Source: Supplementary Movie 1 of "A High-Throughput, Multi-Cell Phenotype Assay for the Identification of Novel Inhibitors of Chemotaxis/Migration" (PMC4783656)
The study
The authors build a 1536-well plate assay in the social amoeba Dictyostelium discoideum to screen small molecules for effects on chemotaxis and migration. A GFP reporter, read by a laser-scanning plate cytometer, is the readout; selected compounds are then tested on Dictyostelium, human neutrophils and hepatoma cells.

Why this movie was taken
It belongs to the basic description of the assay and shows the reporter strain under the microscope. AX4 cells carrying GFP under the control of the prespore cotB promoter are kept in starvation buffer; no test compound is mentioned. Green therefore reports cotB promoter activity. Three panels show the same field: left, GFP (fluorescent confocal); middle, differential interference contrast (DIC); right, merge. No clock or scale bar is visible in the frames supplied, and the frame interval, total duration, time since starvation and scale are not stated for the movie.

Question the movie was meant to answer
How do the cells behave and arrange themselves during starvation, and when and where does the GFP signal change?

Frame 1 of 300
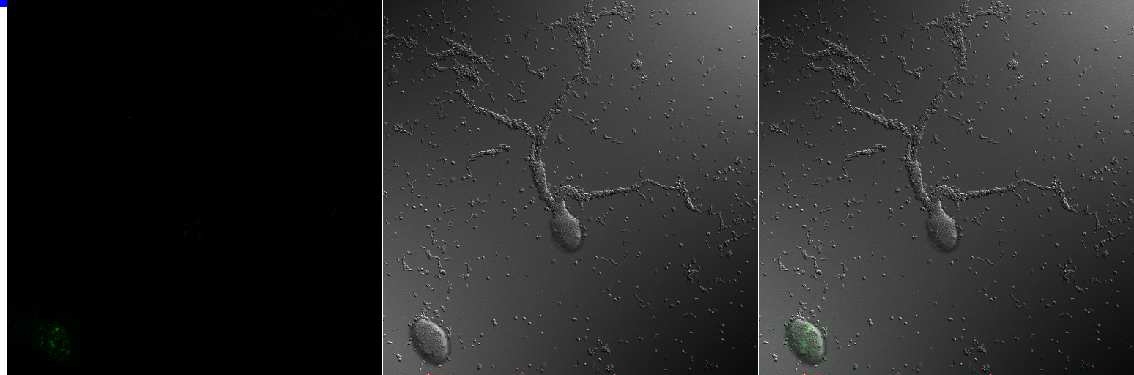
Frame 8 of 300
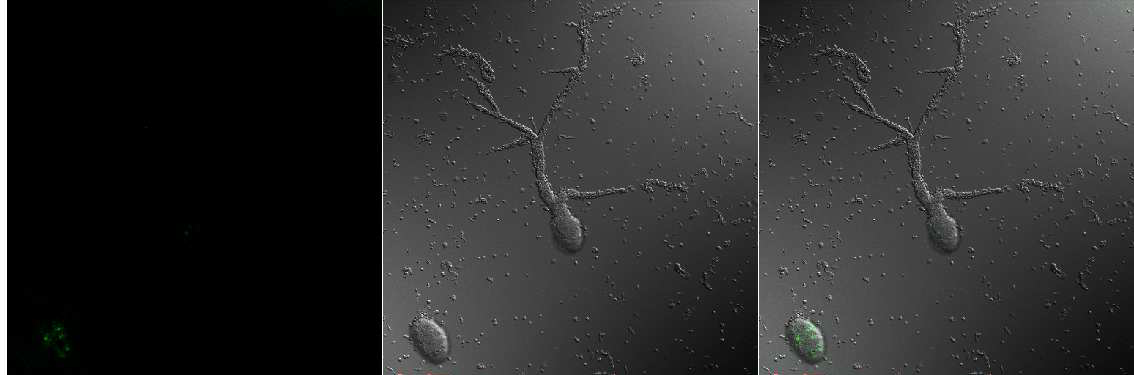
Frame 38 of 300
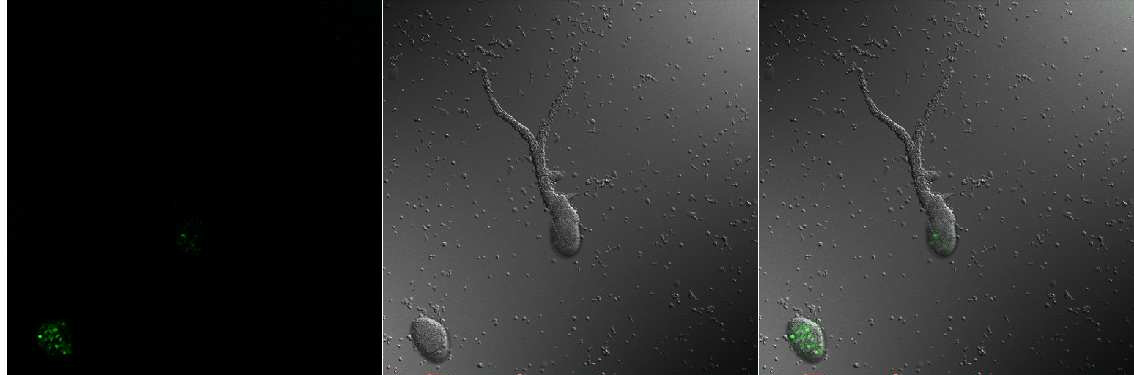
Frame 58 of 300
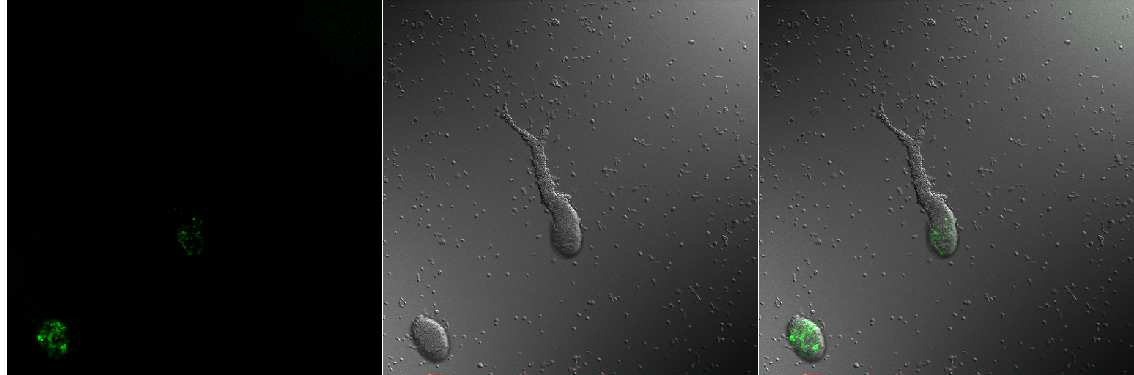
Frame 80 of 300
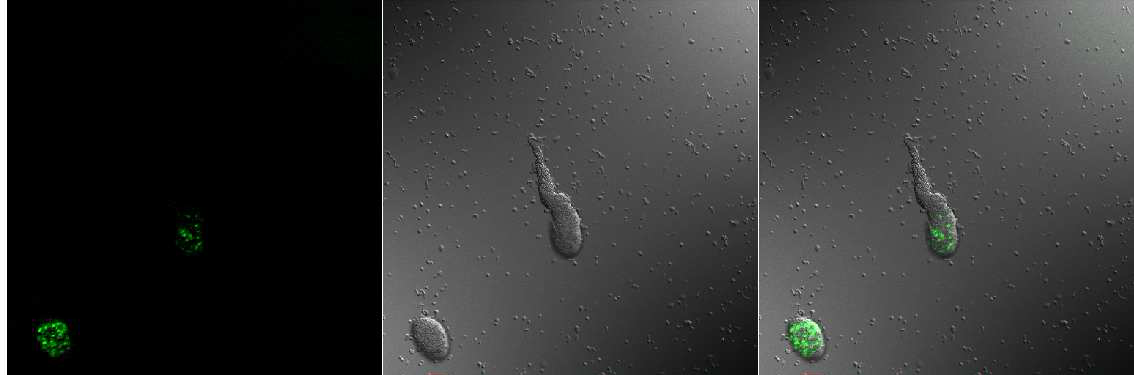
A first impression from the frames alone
One-way flow of expressing cells across the short axis inside a fixed outline, slowing as GFP accumulates. CotB-GFP patches cross the compact mound in one direction, away from the central aggregate. They move about a third of a cell width per frame early and far more slowly late, while the DIC outline stays put. A steady one-way flow needs a return path outside the section, so the mound may be rolling about its long axis rather than rotating in the substrate plane. Rotation is known in other mounds; the axis, and the slowing as the prespore programme fills in, are the parts worth testing. Slowing could reflect loss of cAMP waves, stronger adhesion, or differentiation itself. The link to GFP is only a correlation.

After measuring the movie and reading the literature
A still slime-mould mound may roll inside
In one clump of starving slime-mould cells whose outline barely moves, glowing cells stream from one side to the other, as if the clump were rolling in place, and the stream slows about four-fold over the movie.

What would prove rolling, a return flow at another depth, cannot be tested here: the movie is one optical section of one compact mound, with no clock.

Starving Dictyostelium cells gather into mounds, within which they are known to circulate. This movie, made to show a prespore GFP reporter switching on, has a compact mound at lower left whose outline hardly moves (at most 0.5 px per 20 frames). Inside it, GFP-bright cells travel down and left, away from the central aggregate.

The motion is real. Displacement is (-1.08, +0.79) px/frame early, flips when time is reversed and vanishes when frames are shuffled; 199 of 217 sampled frame pairs go along the flow. Spots can be followed by eye, and kymographs show tracks crossing from edge to edge. Nine of nine lines across the mound share one sign through frame 225. Spinning in the substrate plane would give opposite signs on opposite sides, so it is excluded for this section.

Cells that keep crossing a stationary mound should return at an unseen depth. Rolling about a horizontal axis is the simplest account; fountain-like overturning remains open. The return was not seen: GFP shows no counter-flow early, DIC is inconclusive, and no rolling period emerged.

Flow slows from 1.8-2.0 to 0.4-0.5 px/frame. Clipping and synthetic-motion controls reject saturation and compression as the main cause. Late data are weaker: in frames 226-300 four of nine lines give zero, and after frame 200 direction is not resolved.

The cause of slowing is untested. Loose cells also appear to slow (mean step 1.51 to 0.65 px), and the second aggregate is slower while dimmer (0.5 px/frame at 15-46 GFP units, against 1.2-1.3 at 90-106). Both count against GFP or prespore fate as the brake. Yet free-cell numbers fall from 217 to 153, so the motile ones may simply have joined aggregates, and frame spacing may be uneven: by eye, Figure 2A's 15 h still falls near frames 150-190.

The other aggregate has mixed flow and a feeding stream, so it is not a replicate. The paper's other two movies contain no mounds, and its text and Figures 1-2 describe only aggregation and rising GFP.

The nearest work I opened, PMC3783435, reports circular movement in Ax4 mounds that increases as fingers form; PMC9623536 reports rotation about the mound centre during differentiation. What is left as new is one mound with an apparently horizontal axis and a wind-down. A time-stamped z-stack with sparse labels would settle both.

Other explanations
1. In-plane (vertical-axis) rotation: less than 3% for this section. Against: 9 of 9 lines share one sign, 4 of 4 half-mounds.
2. Focus or stage drift: less than 2%. Against: both outlines stay put and the two aggregates' flows differ in direction.
3. Moving on/off expression or a shape wave, not moving cells: about 5%. Against: bright cell-sized spots can be followed by eye for 6-10 frames. No labelled single-cell tracks, so not excluded.
4. Fountain-like overturning, or travel in and out of the section by another path: about 25%. Not separable without depth.
5. Slowing as a saturation or codec artefact: less than 5% for the main trend (controls); a live concern for the last 75 frames.
6. Uneven frame interval: about 10-15%. By eye, Figure 2A's 12 h still matches frame 1 and its 15 h still resembles frames 150-190; the interval afterwards is unknown.
7. Prespore differentiation slows the flow: about 10-15%. For: both change over the movie. Against: free cells appear to slow too; the second aggregate breaks the relation.
8. Photodamage, crowding, stronger adhesion, loss of cAMP waves: possible, untested.

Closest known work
NEAREST, PMC3783435 (passages read): cells in Ax4 mounds mostly move circularly, in either direction with reversals; rotation increases as mounds turn into fingers. Same: circulating cells in wild-type mounds. Differs: circular motion visible in the image plane, reversals, speeding up rather than slowing.
PMC9623536 (passages read): cells rotate round the mound centre for about 4-6 h while differentiating; about 15 um/min tangential in ATP-poor cells. Same: collective rotation during fate choice. Differs: rotation about the mound centre; no decay tied to a prespore reporter in the passages read.
PMC6345914 (passages read): cAMP waves rotate in loose mounds, run top to bottom in tight mounds, and fade by the slug stage. A lead for the slowing only.
PMC6478855 (passages read): cAMP waves persist in slugs, slower and less regular with age. Different stage.
PMC3515798 (not opened, title and abstract opening only): oxygen-dependent submerged development.
LEFT AS NEW: one mound with apparent horizontal-axis flow that winds down.

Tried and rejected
Plain frame correlation for speed: pulled toward zero by static codec blocks; replaced by shear-stacked kymographs with synthetic controls. DIC counter-flow: inconclusive. Pattern recurrence for a rolling period: weak bumps at lags 34-38 and 74-82 in frames 81-180, too few cycles. Splitting the section into thirds along the flow: estimator hit its limit in 9 of 9 cases, unusable. Automatic DIC outline: caught only the rim. Opposite flow of the two aggregates as a finding: dropped, because the second has mixed flow and stream input. Scripts in checks stopped early; only printed output was used.

